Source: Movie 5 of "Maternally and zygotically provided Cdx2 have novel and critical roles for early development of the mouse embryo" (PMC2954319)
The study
The authors inject mouse zygotes with reagents that deplete the transcription factor Cdx2 (dsRNA, siRNA or morpholinos), culture them, and test what Cdx2 does in pre-implantation development.

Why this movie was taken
It is a specificity control for the dsRNA. One embryo was injected at the zygote stage with Cdx2-specific dsRNA, synthetic Cdx2 mRNA and DsRed mRNA (injection marker; not displayed as a separate channel). Left panel: greyscale DIC. Right panel: three-dimensional reconstruction, made with SIMI Biocell tracking, of the positions of cell centres on black. Each sphere is the centre of one cell's nucleus: red for live cells, white for cells that just died or are about to die. Embryos in this study were generally filmed for about 72 h from the 2-cell stage, every 15 min, in 15 focal planes; the interval between frames of this file is not stated. No clock or scale bar is visible in the supplied first and last frames.

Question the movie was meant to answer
How does an embryo given both Cdx2 dsRNA and synthetic Cdx2 mRNA develop over the filming period, in its shape, cell number, cell positions and cell survival?

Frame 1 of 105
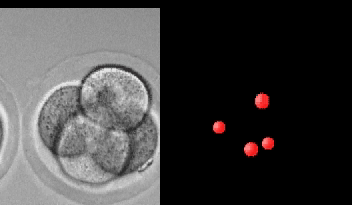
This mouse embryo is at the four-cell stage, still cleaving without growing, with each division splitting the egg's cytoplasm into smaller blastomeres inside the zona pellucida. Four live nuclei are tracked, none marked as dying. The blastomeres are large and rounded with deep clefts between them, so they have not compacted. Their overlapping arrangement suggests a roughly tetrahedral packing. A flattened sliver lies beneath the zona, and a small dark shadow, out of focus, lies over the upper blastomere; either could be a polar body.

In normal mouse development, blastomeres flatten together at about the eight-cell stage through E-cadherin adhesion and polarise along their outer surfaces. Later divisions place some cells inside. Outer cells become trophectoderm, an epithelium that seals with tight junctions and pumps in fluid to form the blastocyst cavity, while inner cells form the inner cell mass. Cdx2 is a transcription factor known to promote trophectoderm fate and repress pluripotency genes in outer cells.

Here the dsRNA should destroy Cdx2 transcripts by RNA interference, while the synthetic mRNA supplies Cdx2 again. If defects caused by the dsRNA really come from losing Cdx2, this embryo should compact, cavitate and keep its cells alive. Off-target toxicity would not be corrected. At four cells, neither outcome can yet be judged.

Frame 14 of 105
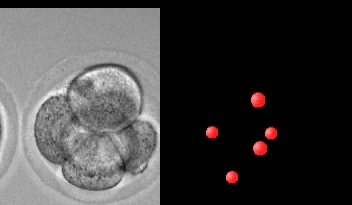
The embryo has begun its third round of cleavage: one blastomere has divided, taking it from four to five cells while the other three remain undivided. After a quiet period, the lower blastomere's single tracked nucleus gives way to two, which then move apart. The DIC soon shows a smaller, rounded daughter against the zona where a larger cell had been. Chromosomes were probably pulled apart by the spindle just before an actomyosin ring completed the cleft. The neighbouring cells shifted as the daughters settled, and the nuclear arrangement then held nearly steady.

This staggered timing is normal in mouse embryos, whose blastomeres do not divide in strict synchrony, so it need not reflect the injections. Cells are still rounded with clear clefts, so compaction has not begun, and no nucleus is marked as dying. Early division and survival are intact, but rescue cannot yet be judged: the main demand on Cdx2, in trophectoderm formation, comes later.

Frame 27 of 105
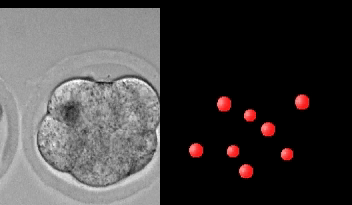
The embryo has finished its third cleavage and is now compacting. The remaining blastomeres divide in quick succession, taking the live nuclei from five to six to eight. The new daughters are at first distinctly round, with sharp clefts. Soon after the eighth nucleus appears, they flatten against one another: internal borders fade in DIC and the outline smooths, although shallow notches still mark individual cells. The nuclei rearrange as the daughters settle, then barely move while flattening continues, so the cells are changing shape more than position.

In other mouse embryos, E-cadherin contacts and cortical actomyosin tension widen cell contacts at this stage, and outer surfaces acquire apical polarity; both are probably happening here, though neither is labelled. No nucleus is marked as dying. Division, adhesion and survival are therefore intact, consistent with rescue. But embryos lacking only zygotic Cdx2 are known to compact too, so the stronger test remains building and maintaining a trophectoderm.

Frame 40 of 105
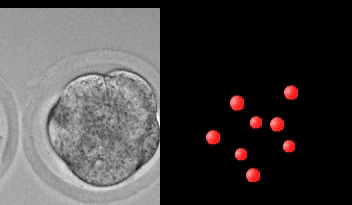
The eight-cell embryo completes most of its compaction without dividing, and begins to turn within its zona. Its eight tracked nuclei all persist and none is marked as dying. The blastomeres keep widening their contacts: the notches between outer cells become shallow, the broad gap at the top closes to a narrow crease, and the embryo changes from a lobed cluster to a nearly round mass. The nuclei, which had barely moved as flattening began, draw together across the embryo's width by about a fifth, while their spread along the other axis does not shrink. Compaction alone should draw them in from all sides, so some of this narrowing is probably the whole embryo rolling. The dark, out-of-focus shadow over an upper flank cell supports this: it slides sideways until it reaches the embryo's edge, as a polar body lying on the surface would if the embryo turned.

In other mouse embryos, actomyosin tension at the contact-free surface drives compaction, with E-cadherin holding the contacts. The same forces are probably acting here while the cells prepare for their next division. There is no cavity yet, so the dsRNA plus Cdx2 mRNA leaves adhesion and survival intact, but trophectoderm function remains untested.

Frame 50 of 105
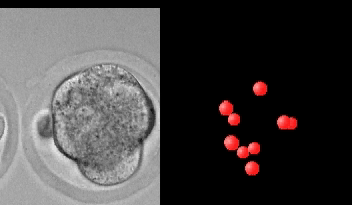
The embryo has begun its fourth cleavage, going from eight to nine cells, after turning within its zona. Before the division, the larger, probably nearer nuclei on each flank and the smaller, probably deeper ones slide past each other, so some pairs line up in projection and the arrangement narrows further. At the same time the dark shadow passes beyond the embryo's edge and begins to resolve into a small round body, probably a polar body carried round by the roll. This makes rotation, not only compaction, a cause of the nuclei's earlier approach. One nucleus on the embryo's flank is then replaced by two close together, which move apart.

Soon afterwards a neighbouring outer cell bulges from the smooth surface with sharp notches, although it apparently still has a single nucleus. It is probably rounding up for mitosis, as rising cortical tension and weaker contacts locally undo compaction.

In other mouse embryos, this round of division produces the first inner cells. The daughters' depth cannot be judged here, so their fate is unknown. No nucleus is marked as dying and no cavity has formed: proliferation continues, but trophectoderm function remains untested.

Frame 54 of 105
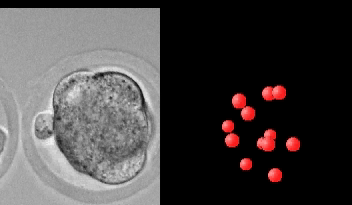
The embryo is partway through its fourth cleavage, and its tracked live nuclei rise from nine to eleven and then to twelve. Several cells divide close together but still out of step. The last increase probably comes from an upper-flank cell, where two nuclei now lie close together and a new notch marks the surface. Other nuclei shift at the same time, so not every daughter can be traced to its parent.

The bulging outer cell elongates, keeps sharp clefts for a while, then flattens back against its neighbours. This fits mitotic rounding followed by re-adhesion, as cortical tension falls and E-cadherin contacts spread again, but the tracking does not show whether this cell itself divided. Each division thus loosens compaction only locally and briefly.

Some nuclei now overlie the embryo's middle, but in projection they could be near a surface, so they cannot be called inner cells. No nucleus is marked as dying. A small pale patch under the surface is not clearly a fluid cavity, so trophectoderm function, the stronger test of rescue, is still to come.

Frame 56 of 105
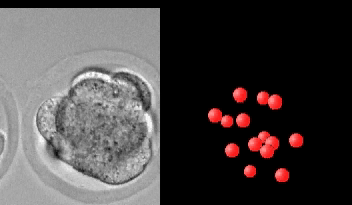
The embryo is nearing the end of its fourth cleavage, with live nuclei rising from twelve to fourteen and compaction loosening over much of its surface. An outer flank cell bulges first, opening a sharp notch with its upper neighbour; the cells at the top then separate from the smooth outline as well. One added nucleus lies where the flank cell bulges, so this cell has probably just divided. The other joins the central cluster, now four nuclei, but its parent cannot be identified.

Several cells are probably rounding up together, as mitotic cortical tension outcompetes E-cadherin contacts, so loosening is less local than my last note suggested. The reconstruction stays unchanged while the bulge forms, so it cannot time the divisions exactly.

The pale subsurface patch is gone where the flank cell bulged, which weakens the case that it was a cavity. The bright crescents under the upper cells are probably optical edges, not fluid. No nucleus is marked as dying, and trophectoderm function remains untested.

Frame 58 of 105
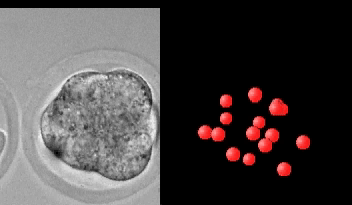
The embryo appears to complete its fourth cleavage and quickly restore compaction. The flank and upper cells that had bulged sink back into a common, smoother outline within one frame, before the tracked nuclei move; shallow notches remain at the top and lower edge. This supports mitotic rounding in the last note: as cells leave mitosis, cortical tension probably relaxes and E-cadherin contacts spread again. A change of focal plane could exaggerate the speed.

Live nuclei then rise from fourteen to probably sixteen, although three seem to overlap on the upper flank, so the count is tentative. Many nuclei shift at once and the central four spread apart, as daughters settle or the embryo turns, so parentage cannot be traced.

No nucleus is marked as dying, and no clear cavity has formed; the pale flank patches are small and changeable. Proliferation and adhesion therefore look intact with dsRNA plus Cdx2 mRNA, while trophectoderm function remains untested.

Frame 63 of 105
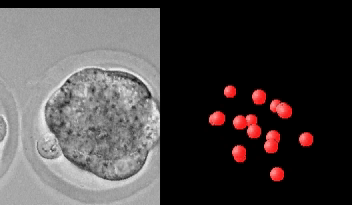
The embryo is now at 16 cells and pauses between cleavages, re-compacting while it turns. The overlapping nuclei on the upper flank partly separate in view, supporting the earlier count of sixteen, and none is marked as dying. The top notch grows shallow and the outline smooths, so daughter cells are probably spreading their E-cadherin contacts again as mitotic tension falls.

The nuclei move in two opposing streams: larger spheres, probably those nearer the viewer, shift toward the embryo's right side, while smaller ones shift left. This fits the embryo rolling inside its zona better than cells migrating individually.

A small round body with dark granules also emerges from a blurred shadow at the lower flank. It has no tracked nucleus, so it is probably a polar body brought into focus rather than an extruded cell.

A pale granular patch on the opposite flank is not clearly fluid. Survival and adhesion remain intact, but without a cavity, trophectoderm function is still untested.

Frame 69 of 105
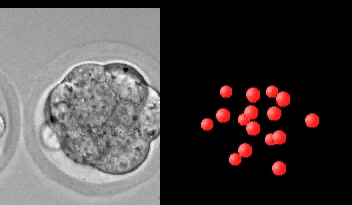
The embryo stays at sixteen cells, in interphase between cleavages for most of this interval, while it keeps rolling inside its zona. All sixteen nuclei can now be seen separately, which settles the earlier tentative count; none divides or is marked as dying. Paired nuclei slide apart as the smaller, probably deeper ones drift left relative to the larger ones, so the separation reflects turning rather than mitosis.

The surface stays fairly smooth at first, then notches deepen at the top and sides and outer cells bulge, with internal borders clearer. Some cells may be rounding up for the fifth cleavage, as cortical tension again rises against E-cadherin contacts, but a shifted focal plane, suggested by the probable polar body blurring, could exaggerate this.

Pale areas beneath the upper cells and at the right flank are more distinct. The flank area contains granules, so it may be cytoplasm; early fluid pockets under the upper cells are possible but unproven. Cavitation, and thus trophectoderm function, remains undecided.

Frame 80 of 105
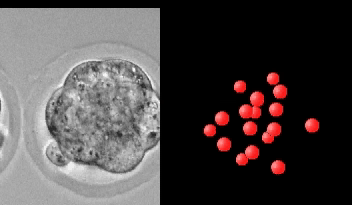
The embryo starts its fifth cleavage at the end of this interval, after another long pause at sixteen cells. A seventeenth live nucleus appears on the lower flank only in the last step, close to the small granular body. It is probably a daughter of a nearby flank cell, but neighbouring nuclei shift at the same time, so its parent is uncertain.

The surface first smooths without any added nucleus, so the bulging in my last note was probably not the start of this cleavage. Flank and lower cells bulge again as the new nucleus appears, fitting mitotic rounding against E-cadherin contacts. Before that, most smaller, probably deeper nuclei drift right relative to larger ones, reversing the earlier motion: the embryo seems to rock in its zona.

A pale crescent forms beneath the upper cells, then breaks into patches. It could be early fluid that failed to persist, but changed focus or cytoplasm is equally possible. No nucleus is marked as dying; without a stable cavity, trophectoderm function remains undecided.

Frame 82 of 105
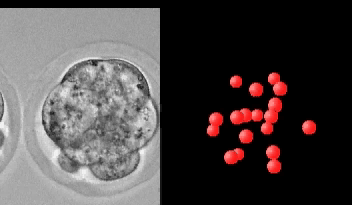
The embryo continues its fifth cleavage, with live nuclei rising from seventeen to eighteen. The lowest outer cell first bulges farther from the mass, opening sharp clefts on both sides while the tracking stays unchanged. Many nuclei then shift together, and two lie in line at that bulge, one in its centre and one nearer the embryo's interior. This cell has probably just divided: high cortical tension would round it up and loosen its E-cadherin contacts. A central nucleus could instead be the added one, because its neighbours regroup in the same step. If the lower pair are sisters, one may be placed more deeply, but projection cannot show that it is an inner cell.

Elsewhere, the upper and flank outline becomes smoother, so loosening remains local. The pale right flank contains a tracked nucleus in projection, which favours cell cytoplasm over a cavity there. Pale patches elsewhere are more conspicuous but scattered, and could be fluid, cytoplasm or changed focus. No nucleus is marked as dying; trophectoderm function remains undecided.

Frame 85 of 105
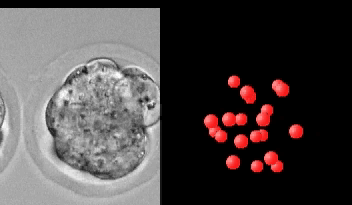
The embryo continues its fifth cleavage, with live nuclei rising from eighteen to twenty and none marked as dying. The lowest outer cell sinks back into a smooth contour before the tracked nuclei move, supporting the view that it had just divided: cortical tension probably falls after mitosis, letting E-cadherin contacts spread again. Loosening then shifts elsewhere. The right flank cell swells out as a pale dome behind a sharp cleft, and upper cells bulge next as the two new nuclei appear, so some of these cells are probably dividing or about to.

Many nuclei shift in that same step. Extra close neighbours appear on the left flank and near the top and lower edge, but regrouping or turning of the embryo prevents parentage from being assigned.

The dome is dark-flecked by the end and could be cytoplasm seen at changed focus rather than a fluid blister. Pale patches remain small and scattered, with no stable cavity, so proliferation and survival continue while trophectoderm function remains undecided.

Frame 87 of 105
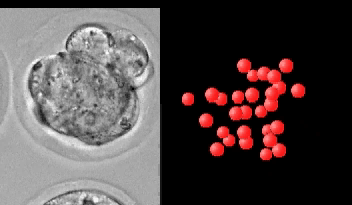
The embryo is most of the way through its fifth cleavage, with live nuclei rising from twenty to about twenty-eight in one step and none marked as dying. If no cell has divided twice, twelve of the original sixteen have now divided. The left flank cell first swells behind a new cleft while the tracking stays unchanged, fitting mitotic rounding. It then sits flatter against the mass as the new nuclei appear.

The imaging field also jumps in that step, bringing a neighbouring embryo into view, so recording time may have been lost. Eight simultaneous divisions cannot be assumed, and parentage cannot be traced.

At the top, two rounded domes now project behind deep clefts, while the rest stays compact. Nuclei lie around these domes in projection, so they are probably whole cells loosened by division rather than fluid blisters. They could also be blastomeres failing to re-adhere; whether they sink back will help distinguish these. The main mass remains granular without a clear cavity, so proliferation and survival are intact, but trophectoderm function remains undecided.

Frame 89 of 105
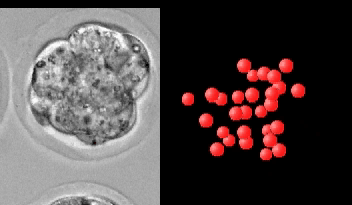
The embryo is drawing its loosened upper cells back into the main mass, partly restoring compaction. The two domes lose their deep clefts within one frame and then sit as broad lobes, while the adjoining left shoulder swells up level with them. This favours whole cells re-adhering after division over blastomeres that cannot: cortical tension probably falls and E-cadherin contacts spread again. A shifted focal plane could exaggerate the speed.

Re-compaction is incomplete. Notches persist around the top and right flank, and a new cleft opens at the lower left. A small dark-edged body sits there, at the same flank where the granular body lay through the sixteen-cell stage. It is probably that polar body back in focus, though a small cell or fragment cannot be excluded. The tracked nuclei stay at twenty-eight without moving, so the reconstruction probably lags behind these shape changes and cannot show whether cells divided.

A smooth, angular patch appears beneath the upper right cells. It could be an early fluid pocket between cells, or a cell in changed focus. No nucleus is marked as dying, and trophectoderm function remains undecided.

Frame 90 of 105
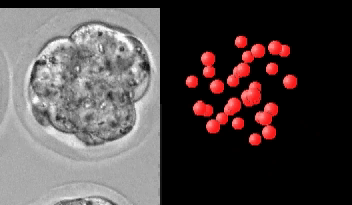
The embryo remains a partly re-compacted mass near the end of its fifth cleavage, with live nuclei at about 29 or 30 after twenty-eight and none marked as dying. Overlapping clusters near the centre and lower right make this count tentative. One or two more cells may have divided, but nearly every nucleus shifts in the same step, so parentage cannot be traced.

The nuclei move mostly upward, while the embryo's outline stays in place in DIC. This is probably the tracking catching up with the earlier field jump, with some turning or settling of daughters, rather than cell migration.

The upper lobes keep their cleft, and the right-flank and lower notches persist, so E-cadherin contacts have not spread enough to smooth the surface. The lower-left dark-edged body neither enlarges nor rejoins the mass, as expected of a polar body rather than a dividing cell. The angular patch under the upper right cells becomes less distinct and more granular, which weakens the case for fluid. With no clear cavity at this cell number, trophectoderm function remains undecided.

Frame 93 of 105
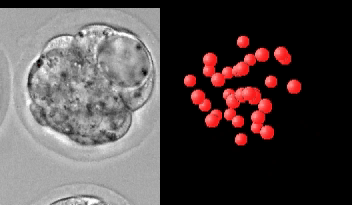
The embryo is probably now cavitating, and the change is abrupt: within a single frame a smooth, rounded space appears at the upper right, already about a seventh of the embryo's area in section. Its border then sharpens and its area grows by roughly 40% over the next two frames, while the outline beside it bulges slightly. Its persistence and growth, with only a thin layer of cells outside it, favour a blastocoel over changed focus, although a swollen cell or large vacuole is not excluded. It lies where I doubted the angular patch, so that patch may have been early fluid after all. In other mouse embryos, pumped fluid first opens many microlumens between cells, which coarsen into one cavity (PMC8445475). Fusion of small pockets could explain the sudden start here, but so could a new focal plane.

In other mouse embryos, Na⁺/K⁺-ATPase in outer cells drives ions inward, water follows, and tight junctions retain it. The same is probably happening here. The tracking holds at about 30 or 31 live nuclei, none marked as dying. Central nuclei regroup in the last step, perhaps displaced by fluid, perhaps by turning.

This is the first evidence of trophectoderm function, consistent with rescue. But embryos lacking zygotic Cdx2 still form a blastocoel and then fail to maintain the blastocyst (PMC5719399), so keeping and expanding this one is the real test.

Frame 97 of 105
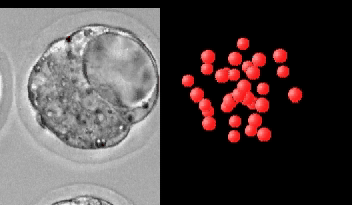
The embryo is expanding its cavity, which is now almost certainly a blastocoel. The space enlarges over successive frames without visible collapse, roughly doubling in area to span more than half the embryo's width. It is now much larger than its neighbouring cells, making the swollen cell or vacuole I allowed for unlikely.

The embryo's outline grows only slightly, so fluid is mainly displacing the granular cell mass to one side. Outer cells over the cavity are stretched into a thin wall, and the upper and lower-flank notches become shallower. Continued ion pumping, water entry and tight-junction sealing would probably produce this pressure. The displaced mass may contain the future inner cell mass, but fates are unlabelled.

Tracked nuclei stay fixed until the last step, then regroup, with an upper-right pair separating along the edge. They number about 31, none marked as dying. Cavity growth strengthens the case for working trophectoderm and rescue, but longer maintenance remains to be shown.

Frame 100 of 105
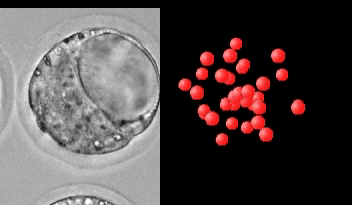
The embryo keeps its blastocoel inflated and continues to expand it, more slowly than in the last interval. The cavity enlarges steadily toward the embryo's interior and lower flank, with no visible collapse. The outline grows little, so most of the added volume comes from squeezing the granular cell mass into a thick crescent. The upper notch disappears and the lower-flank notch shrinks as outer cells are drawn into a smoother, tauter contour. Fluid pressure is probably stretching them, sustained by continued ion pumping, water entry and tight-junction sealing, although re-adhesion could contribute.

About 31 live nuclei remain, with none marked as dying. They hold still until the last step, when the central group tightens and one nucleus at the cavity-side edge shifts farther along it. This probably shows the tracking catching up with displacement by fluid, perhaps with some turning. The central group cannot be called inner cell mass from projection.

Maintaining the cavity strengthens the evidence for working trophectoderm and rescue, but a late collapse is not yet excluded.

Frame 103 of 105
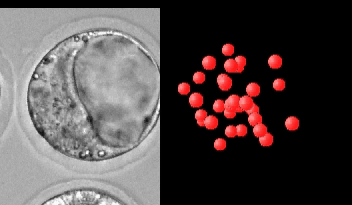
The embryo is still inflating its blastocoel and now has the form of an expanded blastocyst. The cavity pushes down into the lower flank, where the last notch disappears early in the interval and the outer cells form one smooth, round contour. The embryo itself enlarges slightly, mostly toward its lower edge, while the granular mass thins there and remains pressed to one side. Continued ion and water transport behind tight junctions is probably stretching the outer layer. A dark thickening in the thin wall opposite the mass is probably the body of a flattened trophectoderm cell.

The tracked nuclei move only in the last step. Most shift downward, and several line up from the central cluster toward the lower edge, perhaps following the cavity's border, although projection or slight turning could create this line. About 31 remain, none marked as dying.

With no visible collapse, barrier and pumping functions appear maintained, further supporting rescue. Cell identity and later development remain untested here.

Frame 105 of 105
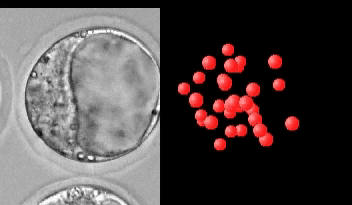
The embryo ends the movie as an expanded blastocyst whose cavity is still filling. The blastocoel pushes farther into the lower flank: the slanted lower part of its border blurs, then re-forms closer to the mass, leaving a nearly upright boundary. The cavity now occupies about three-fifths of the embryo's area in section. The granular mass is squeezed into a narrower cap while the outline swells slightly, so fluid entry still probably outpaces any leakage. The dark thickening opposite the mass moves outward with the wall, as expected if it is a flattened trophectoderm cell under stretch.

The tracked nuclei do not move, so the reconstruction cannot show whether the line of nuclei follows this new border. About 30 can be separated and overlap could hide another.

Over the whole movie, this embryo divided from four cells, compacted, and kept its cavity without visible collapse or any cell marked as dying. That is consistent with Cdx2 mRNA rescuing the dsRNA effect. One embryo cannot prove it: even among embryos lacking both maternal and zygotic Cdx2, 69% rather than all arrested as morulae (PMC4319684), so an embryo that would have developed anyway is possible. Cell fate, hatching and implantation remain untested.

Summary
Blastomeres divide without growing, adhere, and form a pumping outer epithelium that inflates the blastocoel. Times are frame numbers because the file's interval is unstated. The embryo starts with four rounded cells (1), has five from 10 and eight from 17, then compacts through 40. Its fourth cleavage (about 47–58) gives sixteen cells, out of step and with local loosening of compaction. Before it and during the long pause after it, near and deep nuclei slide past each other and a probable polar body shifts round the edge, so the embryo appears to roll within its zona. The fifth cleavage (80–90) gives about 30 cells. A field jump between 86 and 87 may hide lost time. A cavity appears abruptly at 91, covering about a seventh of the embryo's section, and expands without visible collapse to about three-fifths by 105, when the cell mass is a cap and the opposite wall is thin. Ion transport, water entry and tight-junction sealing probably drive this but are unlabelled. About 30 or 31 nuclei are tracked at the end, and no cell is marked as dying.

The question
The embryo given Cdx2 dsRNA plus Cdx2 mRNA develops into an expanded blastocyst. It goes from four to about 30 live cells, its shape changes from lobed to compacted to smooth and hollow, and its nuclei rearrange through division, probable turning and cavity growth. No death is marked at any frame. The movie answers this descriptive question clearly for one embryo (1, 27–40, 58, 90–105). Exact late counts and positions are limited by overlap and by tracking refreshed only every one to four frames. The Cdx2-depleted embryos in the study's companion movies look different: those viewed show rounded blastomeres or poor compaction, no lasting cavity, and cells marked as dying. That contrast fits rescue, but it supports dsRNA specificity only partly. The siRNA films use another reagent, Cdx2 levels, replicates and cell fates are not shown here, and some depleted embryos may progress anyway: 69%, not all, of embryos lacking maternal and zygotic Cdx2 arrested as morulae (PMC4319684).

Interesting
1. Pale patches come and go beneath outer cells (54, 75–80, 89), then a sizeable cavity appears in one frame (90–91) where the last patch lay. Small pockets could have fused, as mouse microlumens are known to coarsen into one cavity (PMC8445475). Confidence is low, since focus or cytoplasm could explain the patches and a new focal plane the sudden start. Fluorescent dextran with membrane imaging through full depth would test this.

2. Compaction loosens around divisions, then returns (49–58, 80–90). Mitotic tension probably competes with E-cadherin contacts, and the lasting cavity appears only as these divisions subside. Confidence is moderate for the loosening and low for a link to cavitation. Imaging histone, myosin and E-cadherin together, and delaying mitosis, would test it.

3. At 105, if the two panels are aligned, the central nuclei and the line of nuclei overlie the cavity in projection. They could belong to trophectoderm above or below the focal plane rather than to inner cells or the cavity's border. Confidence is low because the tracking lags. Depth coordinates, then Cdx2 and Nanog staining of the tracked cells, would decide.

